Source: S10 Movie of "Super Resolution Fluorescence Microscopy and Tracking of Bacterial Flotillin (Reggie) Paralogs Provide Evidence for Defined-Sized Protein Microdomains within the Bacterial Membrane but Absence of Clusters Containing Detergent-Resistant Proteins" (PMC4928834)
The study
The authors use super-resolution microscopy, particle tracking and two-colour time lapse in live Bacillus subtilis to measure the size and movement of assemblies of the membrane proteins FloA and FloT (flotillins), and to compare them with other membrane proteins.

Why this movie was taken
It is one of a set of two-colour time lapses pairing a flotillin with another membrane protein. Late exponentially growing cells express FloT-CFP from the amy locus and NfeD2-YFP from its original gene locus; nfeD2 is cotranscribed with floT. The left half shows rod-shaped cells in grey transmitted light with fluorescence in green and red overlaid; yellow means both signals in the same place. Which protein is green and which is red is not stated for this movie. The right half is black in the first and last frames. Images are 200 ms apart, 25 frames, played at 6 frames/s. No clock or scale bar; cells are typically about 1 µm wide and 2 to 4 µm long.

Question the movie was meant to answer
How are the FloT and NfeD2 signals positioned relative to each other, and how does each move over time?

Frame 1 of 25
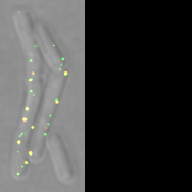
These are rod-shaped *Bacillus subtilis* cells, some still end to end, carrying two tagged membrane proteins. FloT is a flotillin that anchors to the membrane by a hairpin loop and oligomerises into large assemblies (PMC4312047); flotillins have been linked to membrane fluidity and cell-wall synthesis (PMC7360373). NfeD2 is an integral membrane protein encoded in the same operon, which suggests, but does not prove, that they work together. The 25 images span about 5 s, far too short for appreciable growth, so the movie tests whether the two proteins keep company as assemblies move through the membrane.

At the start, both proteins show as discrete foci, many along the cell flanks. In the companion single-label movies each protein also gives a diffuse haze, which this overlay appears to cut away, so a dispersed pool may be hidden. About 11 of some 26 foci carry both labels. Nearly all of the scarcer label, which I will call the partner, lies on the other (about 90% of its area), whereas only about half of the widespread label has partner. In companion movies pairing FloT with SecA or FloA, far less overlaps, so general bleed-through or crowding is an unlikely cause. FloT alone forms more foci than NfeD2 alone, so the widespread label is probably FloT. Some paired signals are offset in differing directions; neighbouring assemblies or movement between exposures could do this. The separate lower cell shows no foci, perhaps from low expression or focus.

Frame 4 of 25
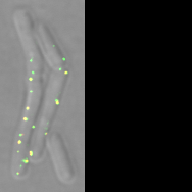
Over these 0.6 s the membrane assemblies show two behaviours. The brightest foci carrying both proteins stay almost in place along the cell flanks, so FloT and NfeD2 signals remain neighbours across several images. Even so, the largest of them, midway along the long left-hand chain, loses over a third of its displayed partner signal while much of its widespread label remains, which suggests bleaching or partner loss. The weaker foci, mostly of the more widespread label, are far less stable: near the lower end of that chain they stretch into short arcs across the cell and change shape from image to image, while the one at the chain's upper pole is seen for three images and then drops below detection. Small mobile assemblies diffusing in the membrane, and blurred during exposure, would explain this, but drift out of focus or signal near the detection limit could too.

Several small foci also switch between one label and both, sometimes repeatedly, so the single-label foci in the opening image cannot be read as stably lacking the partner. This could be proteins meeting and parting, or noise; steady pairing is convincing only for the bright foci.

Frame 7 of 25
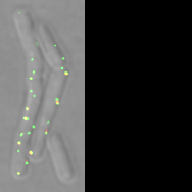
FloT and NfeD2 assemblies keep close company without moving as locked units. On the outer flank of the middle cell, a single-label focus touching a mixed one is not resolved for one image, then stands apart again about 0.2 µm away. The two may have jostled together within a small patch of membrane, but the site's displayed signal is about a third lower in that image, so the single-label focus could equally have dimmed. Lower on that flank, and near the lower end of the left-hand chain, mixed foci end with the two labels side by side. That suggests local rearrangement or loose association, although motion between the two colour exposures could create the same offset.

Most bright mixed foci still hold their sites, but the one near the upper cell junction briefly shows mainly the more widespread label before both return, so even these fluctuate. In the left-hand chain, two faint signals sharpen into compact foci, probably mobile assemblies slowing or entering focus. At its upper pole the widespread label reappears at the same place and is weak again in the last image, so it is flickering near the detection limit and its earlier absence need not mean disassembly.

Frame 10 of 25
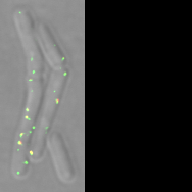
FloT and NfeD2 keep returning to the same membrane sites, but the partner signal drops sharply across the cells. It falls by about 40% in one image, and the number of mixed foci goes from about 12 to 6 while the total number of foci hardly changes. The large mixed assembly midway along the left-hand chain loses most of its partner and part of its widespread label. Bleaching of the partner's fluorophore could contribute, yet the changes are local too: on the middle cell's outer flank a mixed focus shows only the widespread label, in weak pieces, for one image, then regains its partner 0.2 s later. The mixed focus near that cell's lower pole dips and recovers likewise, while others stay mixed. Some partner molecules may leave and rebind a slow assembly, but detection noise or focus probably contributes.

Lower on that flank, the pair noted as side by side loses one label and then nearly fades. In the left-hand chain, a single-label focus briefly looks mixed, smears into an arc and becomes compact again about 0.2 µm away, as expected of a mobile assembly, although its identity is uncertain. The upper-pole focus is brighter and stays visible throughout.

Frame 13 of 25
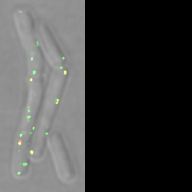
FloT and NfeD2 stay within the same small patches of membrane but rearrange relative to each other there. At the upper cell junction, a focus of the widespread label gains its partner on one side, nearly loses it, then regains it on the other. On the lower outer flank of the left-hand chain, a compact mixed focus stretches along the cell, ending with the less widespread label protruding from a mixed body. Loosely associated or neighbouring assemblies would do this, and a fixed channel offset would not, although sequential exposures still could.

Midway along the left-hand chain, the two neighbouring foci that were among the brightest mixed sites lose nearly all their partner, then shrink and become irregular in the widespread label too, so whole assemblies there are weakening or losing focus. Another focus nearby gains partner over the same images, so a shared focus shift cannot be the whole explanation. The widespread label also forms a brief row of foci across that chain, mostly gone 0.2 s later, probably small mobile assemblies. On the middle cell's lower flank, the nearly faded site recovers, but without its partner.

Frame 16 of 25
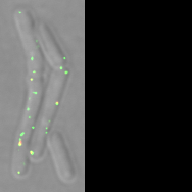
FloT and NfeD2 assemblies keep reshuffling, and a close neighbour can vanish within 0.2 s. On the middle cell's outer flank, two foci of the widespread label 0.2–0.3 µm apart nearly lose the partner, which then returns between them. One compact focus remains, carrying the two labels on opposite ends. It sits at the lower of the two sites and the displayed signal falls by over a third, so the upper focus more probably dimmed or left focus than merged.

Midway along the left-hand chain, the two once-bright sites break into weak scattered signal for two images, then show two small single-label foci. The assemblies may have dispersed, moved during exposure or briefly left focus. The bright focus at the upper cell junction keeps the widespread label but loses its partner for the last two images, so even the brightest pairs can come apart in detection. Higher in the chain, one focus gains partner, almost vanishes and returns, while its close neighbour stays mixed, which argues for local change or noise over a shared focus shift. Below these, a single-label focus appears, smears and stretches across the cell, probably a mobile assembly. The lower cell remains without foci after 3 s, making a momentary focus change unlikely there.

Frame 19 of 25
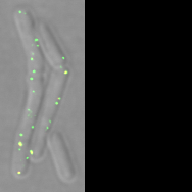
FloT and NfeD2 keep meeting at the same membrane sites, but the pairing within each site is renewed or rearranged within fractions of a second. On the middle cell's outer flank, the upper focus of the widespread label is back at its own site within 0.2 s, as expected if it had only dimmed or left focus. Its partner lies between the two foci, then to one side, and finally beside only the upper focus, as expected if it is loosely held among neighbouring assemblies, though delay between the two colour exposures could exaggerate these offsets. The upper-junction focus partly regains its partner, loses it, then becomes strongly mixed.

At the left-hand chain's lower pole, both labels nearly vanish for one image and return in place while nearby bright foci persist. Disassembly and rebuilding there seems unlikely; brief defocus or unstable detection is more plausible. Midway along that chain, two single-label foci hold for three images, one briefly gaining partner, then give way to weak scattered signal, probably moving during exposure, dimming or dispersing.

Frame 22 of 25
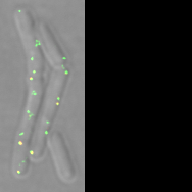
The partner protein favours different neighbouring sites from image to image, while many assemblies of the widespread label stay put. On the middle cell's outer flank, two such foci about 0.3 µm apart both persist, supporting separate assemblies, but the partner leaves the upper one and appears at the lower for three images. In the left-hand chain's upper half, one focus of a neighbouring pair is mixed for two images, then mainly the other is. Partner molecules could hop between nearby assemblies, though loss at one site and independent arrival or flickering detection at the other would look the same.

Near that chain's lower end, the less widespread label briefly dominates a site, then vanishes 0.2 s later, suggesting a short encounter or noise. Midway along the chain, the scattered signal gives way to two foci again; the upper drops out for one image and returns, while the lower stays elongated and changes direction, so motion or focus explains this site better than simple dispersal. A flank focus below them, present in every earlier image, weakens, smears across the cell and is lost, as a mobile assembly might. Both lower-pole mixed sites persist.

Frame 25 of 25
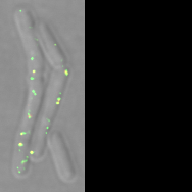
FloT and NfeD2 still share several stable membrane sites at the end, but with less partner than at the start: its displayed total is about half the opening value, and only about a third of the widespread label's area now carries it. Bleaching or partner loss could explain that overall fall. It cannot by itself explain the returns. On the middle cell's outer flank, both neighbouring assemblies persist while the partner shifts from mainly the lower to mainly the upper, then back to the lower and the gap between them. Midway along the left-hand chain, partner reappears on the widespread label after some 2 s with little there. Reversible exchange fits, though flickering detection could mimic it. The upper junction regains strong partner signal within 0.2 s and keeps it.

At the left-hand chain's lower pole, the mixed site loses its partner over two images and then resolves into two small single-label foci, while the nearby flank and middle-cell pole sites stay mixed. Local rearrangement is plausible, but that site has recovered before, so this need not be disassembly. Short arcs still form across that chain, one with partner only at its flank end, probably from mobile assemblies. Over about 4.8 s, association looks local, partial and dynamic; direct binding remains untested.

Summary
In *B. subtilis*, FloT anchors to the membrane by a hairpin loop and oligomerises (PMC4312047), while NfeD2 spans the membrane; their genes are cotranscribed. Both proteins show as discrete foci throughout the 4.8 s, though this overlay probably hides a diffuse pool. At 0 s, nearly half the foci carry both labels, and one label also forms many foci alone. By 1.2 s, paired foci at the upper cell junction, the middle cell's lower pole and the left-hand chain's lower flank still hold their sites. At about 1.6 s, partner signal falls sharply in several cells, and mixed foci drop from about 12 to 6 or 7. The two bright mixed assemblies midway along the left-hand chain lose their partner by about 2.2 s and break into weak signal at 2.6 s; partner returns there near 4.4 s. From about 2.4 s, two neighbouring assemblies on the middle cell's outer flank are usually resolved, and the partner favours one, the other or the gap between them. Weaker foci stretch into short arcs and disappear, probably as mobile assemblies. At the end the partner signal is about half its opening value, perhaps partly bleached. Lasting sites with a changing partner fit loose, reversible association, although weak signal, focus and exposure delay could exaggerate the changes.

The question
The movie answers partly. Over the movie, almost 90% of the partner's area overlaps the widespread label, against about 6% when one signal is shifted along the field, and 24% or less for FloT with SecA or FloA in companion movies. The reverse overlap is only about a third, falling from half at the start. So the partner is rarely seen without the widespread label, but not the converse. The persistent sites at the upper junction and the middle cell's lower pole wander by only about 50 nm or less, although their overlap fluctuates (frames 1–25). On the middle cell's outer flank, the partner's position changes while neighbouring assemblies mostly remain (frames 13–25). Label identities are not stated; FloT forms more foci than NfeD2 in single-label movies, so the solitary foci are probably FloT. I cannot distinguish exchange from flickering detection or bleaching, or show direct binding.

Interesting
1. Mixed foci persist best, but they are also the brightest. Foci that can be followed move about as far per image with or without partner, and dim single-label foci mainly differ in being lost more often. The partner could stabilise assemblies, or larger assemblies could simply stay detectable and capture more partner. Confidence that the partner slows them is low. Track FloT with and without NfeD2, matching foci for brightness.

2. One cell shows no foci throughout, and the short upper cell and the top of the left-hand chain carry little partner. Cells may differ in expression or assembly, but some membrane may lie out of focus. The pattern is clear here; its cause is uncertain. Combine z-stacks and a membrane dye with total fluorescence and promoter reporters.

3. Short arcs recur across the lower left-hand chain. They may reflect transverse movement, random diffusion during exposure or several nearby assemblies. Confidence in directed movement is low. Faster TIRF tracking could separate these, and repeating it after disrupting MreB or cell-wall synthesis would test whether the wall machinery constrains movement.

